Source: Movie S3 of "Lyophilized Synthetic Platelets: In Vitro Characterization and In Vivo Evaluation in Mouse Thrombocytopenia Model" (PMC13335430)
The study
The authors make liposome nanoparticles ("synthetic platelets", SP) carrying three peptides designed to bind von Willebrand factor (VWF), collagen and activated platelets. They prepare a freeze-dried version (Lyo-SP) and compare the two in flow chambers, blood tests and mice.

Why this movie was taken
It is part of the test of the VWF- and collagen-binding peptides. By its number this is the original, non-lyophilized SP; the matching Lyo-SP movie uses the same colours, and no label in the frames separates them. There are no cells. A single BioFlux microfluidic channel, coated with equine fibrillar type I collagen (not stained) and blocked with BSA, is perfused with Cy5-labelled particles (red, 40 µg/ml) and soluble Alexa Fluor 488-labelled VWF (shown in cyan, 5 µg/ml) in PBS at 60 dyn/cm². Flow runs for 10 min with real-time fluorescence imaging; the frame interval is not given and no clock is printed. Scale bar 100 µm.

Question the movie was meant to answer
What do the particles and the VWF do at the collagen-coated surface during flow, and where do the two signals lie relative to each other?

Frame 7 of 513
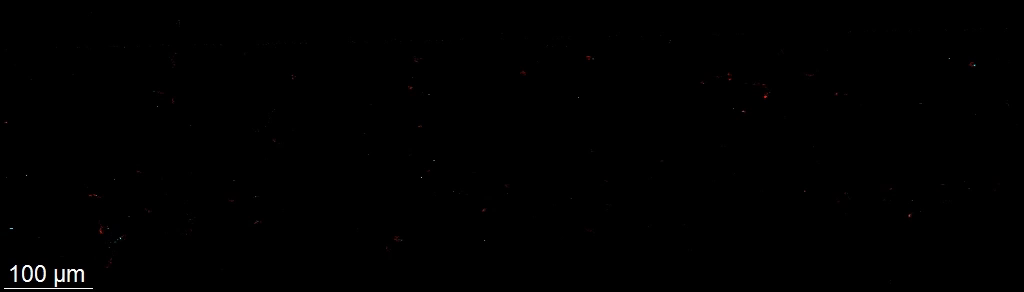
This is a cell-free model of the first step of haemostasis: capture at exposed collagen under arterial-type shear. In vessels, VWF binds collagen mainly through its A3 domain. Strong flow then stretches the anchored multimers and exposes the A1 domain, which tethers platelets through GPIbα before collagen receptors secure them. Here liposomes replace platelets, with one peptide for VWF and one for collagen. Their third peptide has no target because no activated platelets are present. Particles could therefore reach the wall by binding collagen directly, by binding VWF already held there, or by arriving with VWF from solution; the timing and overlap of the two signals will test how closely these routes are linked.

At this early point the surface is almost unoccupied. Cy5 particles form a few sparse, faint patches, some elongated over roughly 10 µm. A single liposome should be far below that size, so these are probably several particles along unstained fibres. VWF appears as scattered points; a few lie beside or within particle patches, one group in a short oblique row, while other spots of each signal stand apart. Pale points may carry both labels. One frame cannot distinguish firm attachment from transit, nor show which component arrived first.

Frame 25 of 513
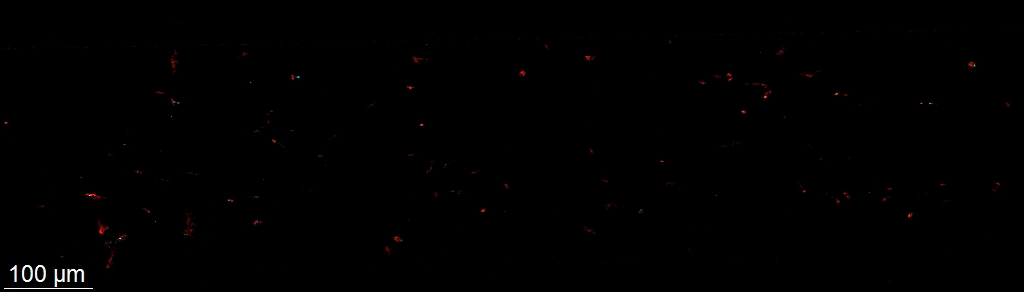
The collagen surface is now capturing particles steadily at fixed sites. Most patches seen earlier remain in place through 60 dyn/cm² flow, become brighter and fill in, while other sites become visible. This supports durable attachment rather than passage, although individual liposomes could still exchange within a patch. One loose scatter of faint points has become an irregular patch nearly 30 µm long, and another has lengthened into a narrow band, as expected if particles are progressively occupying unstained collagen fibres or bundles. The mostly dark gaps probably have little accessible collagen.

VWF gains much less visible signal. Many isolated points are gone, so they were probably in transit or briefly held, but the oblique row persists beside growing particle patches, and several new VWF spots lie next to particles rather than exactly over them. Particle accumulation with little visible VWF fits direct collagen binding, but VWF below detection could still be bridging particles to the surface.

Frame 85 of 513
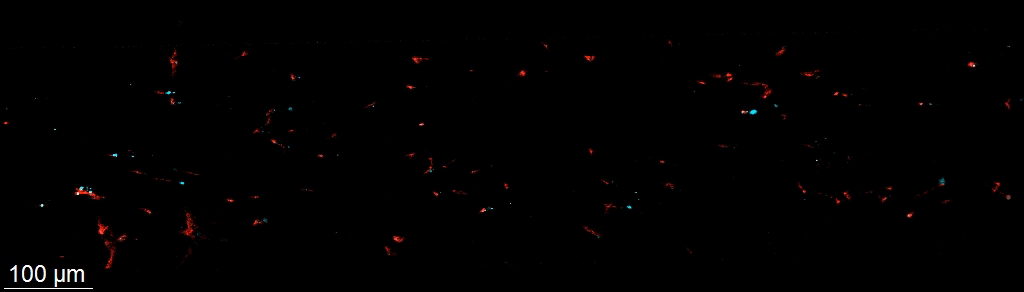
VWF and particles now build up by different kinetics. Particles accumulate gradually on sites they already held, roughly tripling the area they cover as they fill irregular patches and extend fine rows that probably trace collagen fibres. VWF arrives in abrupt steps: compact deposits several micrometres across appear at separate sites between one recorded image and the next, and mostly stay put. Each is too large for one coiled multimer, so they are probably clusters of multimers, formed in solution or assembled at the wall; at this shear, unfolding could promote self-association.

Most new VWF lands beside a particle patch or at its end, with only partial overlap. Particles were usually there first, so shared collagen or capture by the VWF-binding peptide could explain this. One site reverses the order: VWF lands about 10 µm upstream of a patch, where no particles show, then the particle band extends along it and past it. VWF may have recruited those particles, or both may be filling one unstained fibre. Large patches with little VWF grow too, so visible VWF is not required. An isolated pale spot that stays in place may be a VWF–particle complex captured together.

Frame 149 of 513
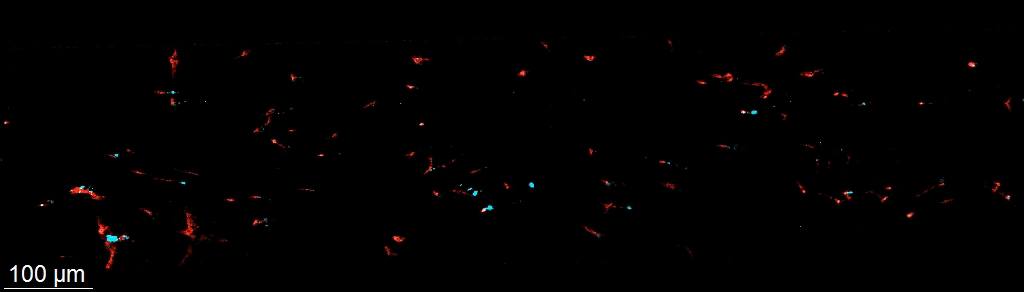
Particles are still accumulating while VWF keeps arriving in steps. Over the interval the area they cover grows by about 40%, almost entirely within or along the edges of patches already present, and the arched band lengthens at its upstream end. Growth is slower than before, but sites on the same, probably collagen-bearing, structures are clearly not yet full.

One VWF cluster lands on a small particle patch and stays, and at the end of the interval a deposit roughly 13 µm long fills the junction of the adjoining branched patch, from nothing visible there to full size between two consecutive recorded images. Such abrupt arrival favours delivery of preformed aggregates over gradual assembly at the wall.

Retention is selective. A large cluster beside a thin particle row is held for a single recorded image, and another near a patch loses most of its signal in place, probably because drag exceeds too few bonds. Yet one cluster persists with no clear particles beneath it while creeping a few micrometres, so unstained collagen may hold VWF alone. The isolated pale spot has gained particles, and a second small particle spot beside it catches its own VWF on one side.

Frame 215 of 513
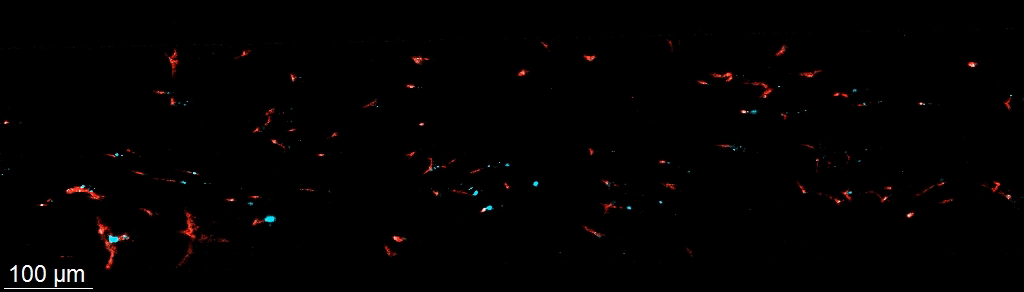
VWF clusters are attaching but not always rigidly, while particles go on filling fixed sites: their signal rises by about a quarter, the arched band extends its upstream end by another 4 to 5 µm, and a patch beyond the branched one gains a fine arm along the flow. The largest new cluster, roughly 12 µm long, appears abruptly on the tip of a particle patch that already held faint VWF. By the next recorded image it has moved about 5 µm off that tip, then slows to a creep of about 2 µm more. A smaller VWF spot on a fine particle row shifts the same way along it, and an isolated cluster also creeps several micrometres. Other VWF spots and the particles stay fixed, so this is not image drift. The shared direction is probably downstream, with drag causing bonds to break and re-form, or a tether to stretch.

VWF also turns over: the deposit in the branched patch shrinks slightly and other spots fade, probably through shedding. Another deposit keeps its brightness, so bleaching alone is unlikely. The new cluster has gained no obvious particle coat, so abundant VWF does not by itself guarantee rapid particle recruitment; its binding sites may be inaccessible.

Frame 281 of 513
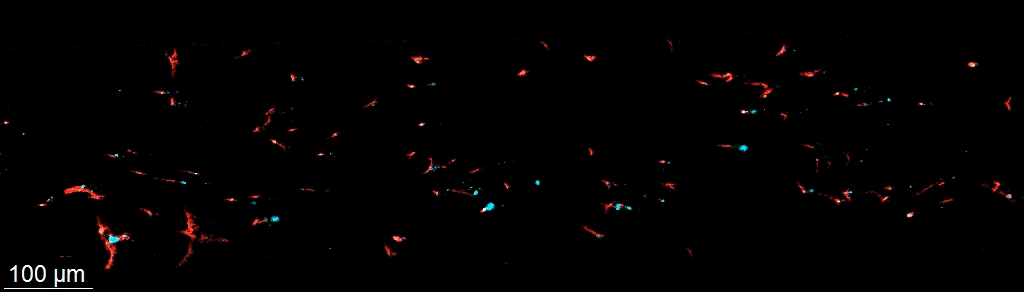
One VWF cluster may have been caught by VWF already at the wall, while particles keep accumulating at a slower pace, with signal up about 16% and the arched band still lengthening upstream. A VWF cluster roughly 11 µm long appears abruptly at the far end of a faint VWF trail extending from a thin particle row. The trail was already there, and immobilized VWF is known to support self-association (PMC3488313), though hidden collagen could also hold the cluster. It slides about 4 µm in the same direction as earlier clusters over the few images it is seen, so its hold looks weak. Earlier in the interval, one cluster landed on a particle patch and stayed, and another VWF deposit doubled in a single step and then held, also fitting delivery of aggregates.

Most VWF lying off the particles is on their same, probably downstream, side, at varying distances that a fixed channel offset would not explain. VWF may be anchored at or near the particles and stretched by flow. The large cluster that left a particle tip earlier has crept about 5 µm farther the same way and lost nearly half its signal, consistent with slow bond exchange and piecemeal shedding. It still shows no obvious particle coat.

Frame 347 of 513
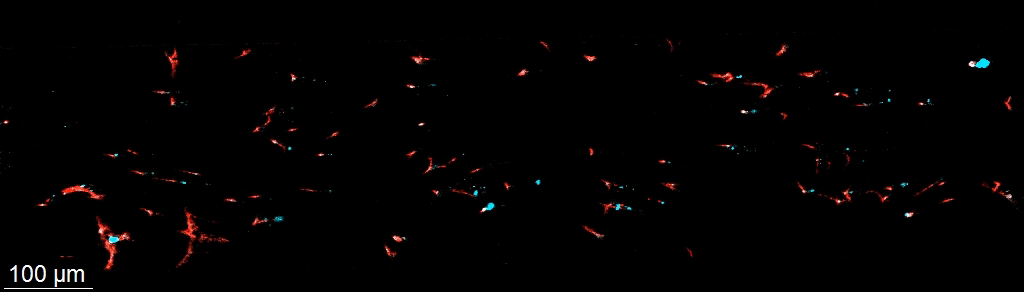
VWF attachment is proving reversible, with large clusters landing, sliding and leaving while particles slowly go on filling their fixed sites. The cluster that may have been caught by anchored VWF at the end of the faint trail is gone by the next recorded image, so any self-association there was too weak for lasting retention.

A second cluster appears with no particle patch directly beneath it, creeps about 11 µm downstream at a fairly steady pace, then disappears between two images with most of its signal still present. This creep-then-loss fits bonds breaking and re-forming under drag until the last hold fails.

Late in the interval, the largest deposit yet, roughly 15 µm long, appears in one step on a compact particle patch that already carried VWF. The patch's upstream end gains strong VWF overlap while the bulk lies downstream, and the deposit stays. Particles, pre-bound VWF or underlying collagen could be the anchor. Elsewhere, the older cluster dims by about a third and creeps roughly 4 µm farther downstream, probably shedding VWF; the large deposits that keep their brightness argue against bleaching as the main cause.

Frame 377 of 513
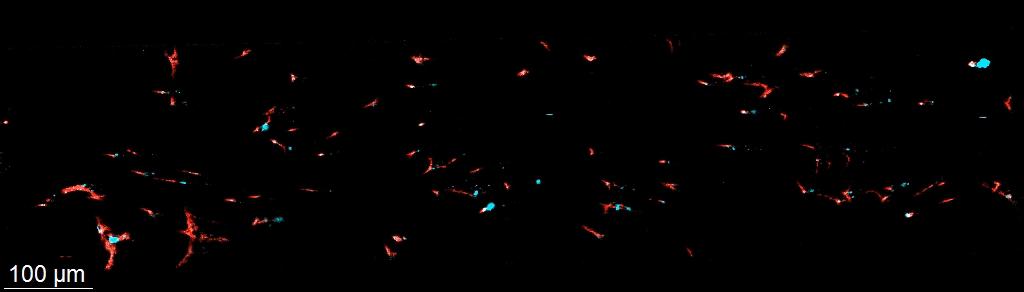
VWF capture continues at particle-bearing sites, and this time the bond holds firmly. A compact VWF cluster roughly 8 µm across appears abruptly in the bend of a particle patch, where faint VWF already lay, and stays there for the rest of the interval without creeping more than about a micrometre. Contact with particles on more than one side may share the drag among many bonds, but hidden collagen or the VWF already there could equally be the anchor. Particle signal in that patch rises only slightly, about as much as elsewhere, so special particle recruitment by this VWF is not evident so far.

The very large deposit that landed late in the last interval also persists. The older creeping cluster has stopped moving but loses another fifth or so of its signal, so shedding does not require sliding. VWF also appears on one arm of the branched patch. Particles are still accumulating, at roughly half the pace seen earlier in the run, which could reflect fewer free sites, though growth has not stopped. Isolated VWF points flash up and vanish, and two short streaks now lie along the direction of the earlier shifts, probably material passing or briefly held near the wall, which supports that direction as the flow axis.

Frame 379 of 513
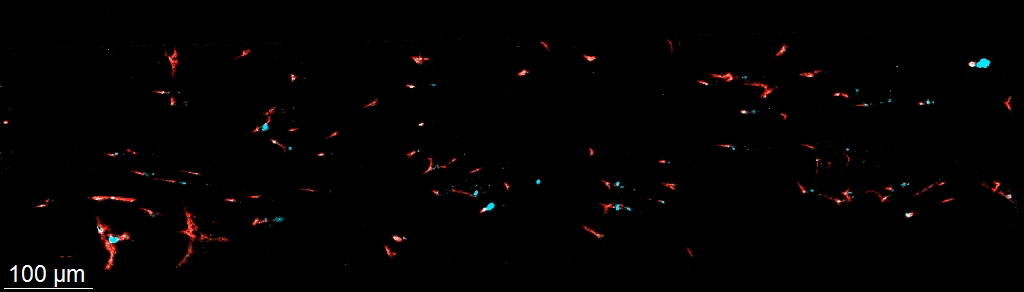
A particle-coated collagen fibre has probably lost part of its hold on the channel wall and been pulled straight by the flow. The arched particle band beside the branched patch had kept its downstream foot fixed while particles extended its upstream end; between two consecutive recorded images it becomes nearly straight along the inferred flow axis and lies about 35 µm farther downstream. Its length stays near 50 µm, as expected if a flexible, unstained backbone moved with its cargo rather than particles detaching and rebinding. The new upstream end sits about where the old downstream foot was, so that foot may have acted as a hinge, although the whole fibre could have slid and caught again. Particle signal on the band falls by roughly a quarter as it narrows, so some particles may have been shed, or the straightened band may present a thinner profile.

Most particles therefore appear to hold the fibre more firmly than the fibre held the wall. Most VWF beside the arch is gone, but one pale spot on the straight band may be VWF carried along. Neighbouring patches, including the bend holding the VWF cluster, stay put.

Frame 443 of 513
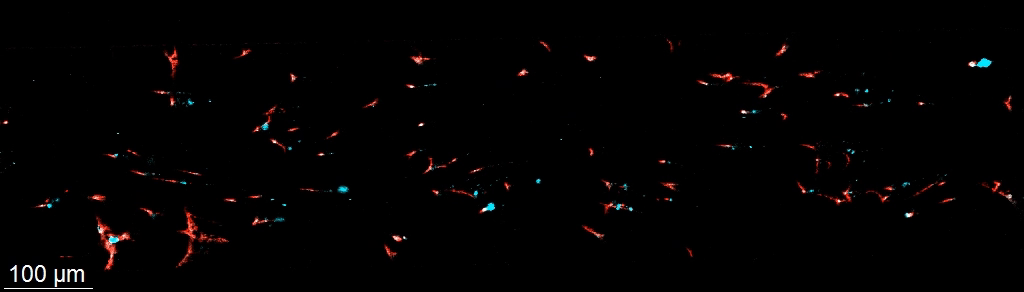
The straightened collagen fibre has probably stretched and then broken under drag. While its upstream end stays fixed, the particle-coated band lengthens from about 51 to 56 µm, its downstream end and the pale VWF-bearing spot both creeping a few micrometres along the flow. Then its downstream two-thirds, with that spot, vanishes between two consecutive recorded images, leaving a stub about 18 µm long. The break lies just upstream of the pale spot, in the stretch that had been elongating or paying out. The stub carries about the particle signal that part of the band had before, so the rest was lost rather than folded onto it. Loss in one piece fits fibre failure or release of a weakly joined fibre better than gradual particle release. The branched patch beside it holds, so this is local failure.

VWF keeps arriving in steps: a cluster roughly 11 µm long lands downstream of the end of a thin particle row and, in the same recorded image, two smaller ones appear downstream of another particle site, as if aggregates arrived in a burst; all stay. A faint, diffuse VWF patch that appears and stays put may be out of focus, perhaps on the opposite wall. The largest deposit persists without an obvious particle coat, while particle signal slowly rises at the deposits held within patches.

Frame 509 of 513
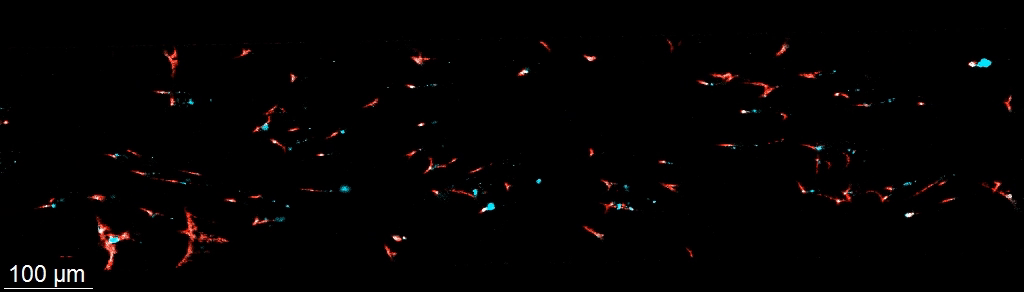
VWF is still turning over on a particle layer that grows only slowly, by about 8% in signal. A small VWF cluster comes into view over a few images to one side of the compact stub of the broken band, brightens, then moves about 9 µm downstream and nearly as far sideways, ending directly downstream of the stub as a faint haze. Swinging into line behind the stub is what a cluster tethered to it, through stretched VWF or a remnant of the fibre, would do in the flow, though the tether is not seen. Neighbouring VWF, including the deposit in the patch's bend, stays bright, so bleaching alone cannot explain the fading; the cluster is probably shedding multimers, although stretching or leaving focus is possible. Under the same flow the bend deposit has not moved, so the local anchorage, not just shear, decides what stays.

The cluster near the end of the thin particle row dims by about a quarter and creeps a couple of micrometres, while new VWF appears in one step at the end of another particle streak and remains. The largest deposit persists without an obvious particle coat. By this point particles form the lasting layer, while about half of the visible VWF overlaps them and nearly all lies within 10 µm. This favours shared or adjacent anchoring sites, but the movie cannot separate peptide binding from hidden collagen.

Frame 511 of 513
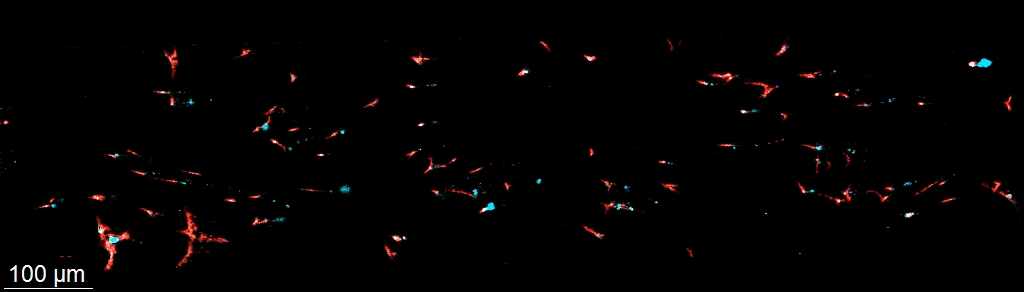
The captured layer does not visibly change over these last two frames. The particle patches keep their outlines, and the large VWF deposits, including the one in the bend, stay bright and in place, so their bonds are holding against the drag at 60 dyn/cm².

Only the smallest VWF-bearing material differs. A few isolated pale points vanish while others appear elsewhere, as expected for material passing or briefly touching the wall. The small VWF tuft on the downstream end of one particle patch looks fainter, but over so short a step this could be flicker and is not clear evidence of shedding.

The step is too short to test slow turnover, but it fits the earlier picture: particles form the stable layer, and VWF at the surface ranges from firmly held deposits to fleeting contacts. It gives no new evidence on whether the VWF beside the particles is held by their peptides or by unstained collagen.

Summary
This cell-free system models the first step of haemostasis: capture at collagen under shear. Times are frame numbers because the interval is not given; the file shows 171 distinct images, each held for three frames, so about 3.5 s apart if it spans the whole 10 min. Sparse faint particle patches and scattered VWF points are both present by frame 7. Particles then fill in at fixed sites and extend into rows, probably tracing unstained collagen fibres. Most sites are marked by frame 149, but accumulation slows rather than stops: the area covered grows by a further three-quarters or so by frame 511, mainly within and along the same sites. VWF behaves differently. From about frame 28 it lands in abrupt, micrometre-sized clusters, probably multimer aggregates, mostly on, beside or downstream of particles. Some clusters creep downstream, shrink or leave (frames 136–340, 445–511). Others hold, including the roughly 15 µm deposit that lands at frame 328 and the one in a patch's bend from frame 349; both remain at frame 511. One particle-coated band, probably on a collagen fibre, loads particles toward its upstream end, is pulled straight at frame 379, lengthens slightly and loses its downstream two-thirds at frame 418. Otherwise particles form the stable layer, while VWF turns over on it.

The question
The movie answers this partly. Particles clearly accumulate and stay at discrete sites under flow (compare frames 7, 149 and 511), whereas VWF binds in steps and is often reversible. The two signals are closely associated but not identical: roughly half of the visible VWF overlaps particles and nearly all lies within 10 µm of them, more than chance would give, while the rest tends to lie on their downstream side (clearest at frames 215–377). Some VWF clusters have no clear particles beneath them, and most of the particle area carries little VWF. The mechanism remains unresolved. Without stained collagen, peptide-free particles or runs lacking VWF, the movie cannot separate peptide binding from shared collagen or VWF below detection.

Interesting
First, VWF clusters creep downstream, one by about 11 µm, before shrinking or leaving (frames 193–340), and one swings into line behind a particle stub (frames 445–509). This could mean bonds breaking and re-forming, or stretching tethers. The motion is clear, the mechanism uncertain. Vary shear and VWF multimer size while tracking clusters, and block the A3 domain.

Second, the largest VWF deposit gains no obvious particle coat (frames 328–511), although particle signal rises slowly at deposits held within particle patches. VWF may be aggregated with its peptide-binding sites hidden, or particles may be depleted near the wall. I am fairly confident of the observation, less of the cause; bright VWF could mask thin coats. Show the channels separately, add fresh particles after deposition, and compare with VWF freed of aggregates.

Third, a particle-coated band grows, straightens, lengthens by about 5 µm, then mostly disappears (frames 347, 379, 415, 418), suggesting that fibre anchorage can limit retention. The movement is clear; fibre failure is probable, from one example. Label the collagen and repeat with crosslinked fibres and without particles, to test whether bound particles add drag.

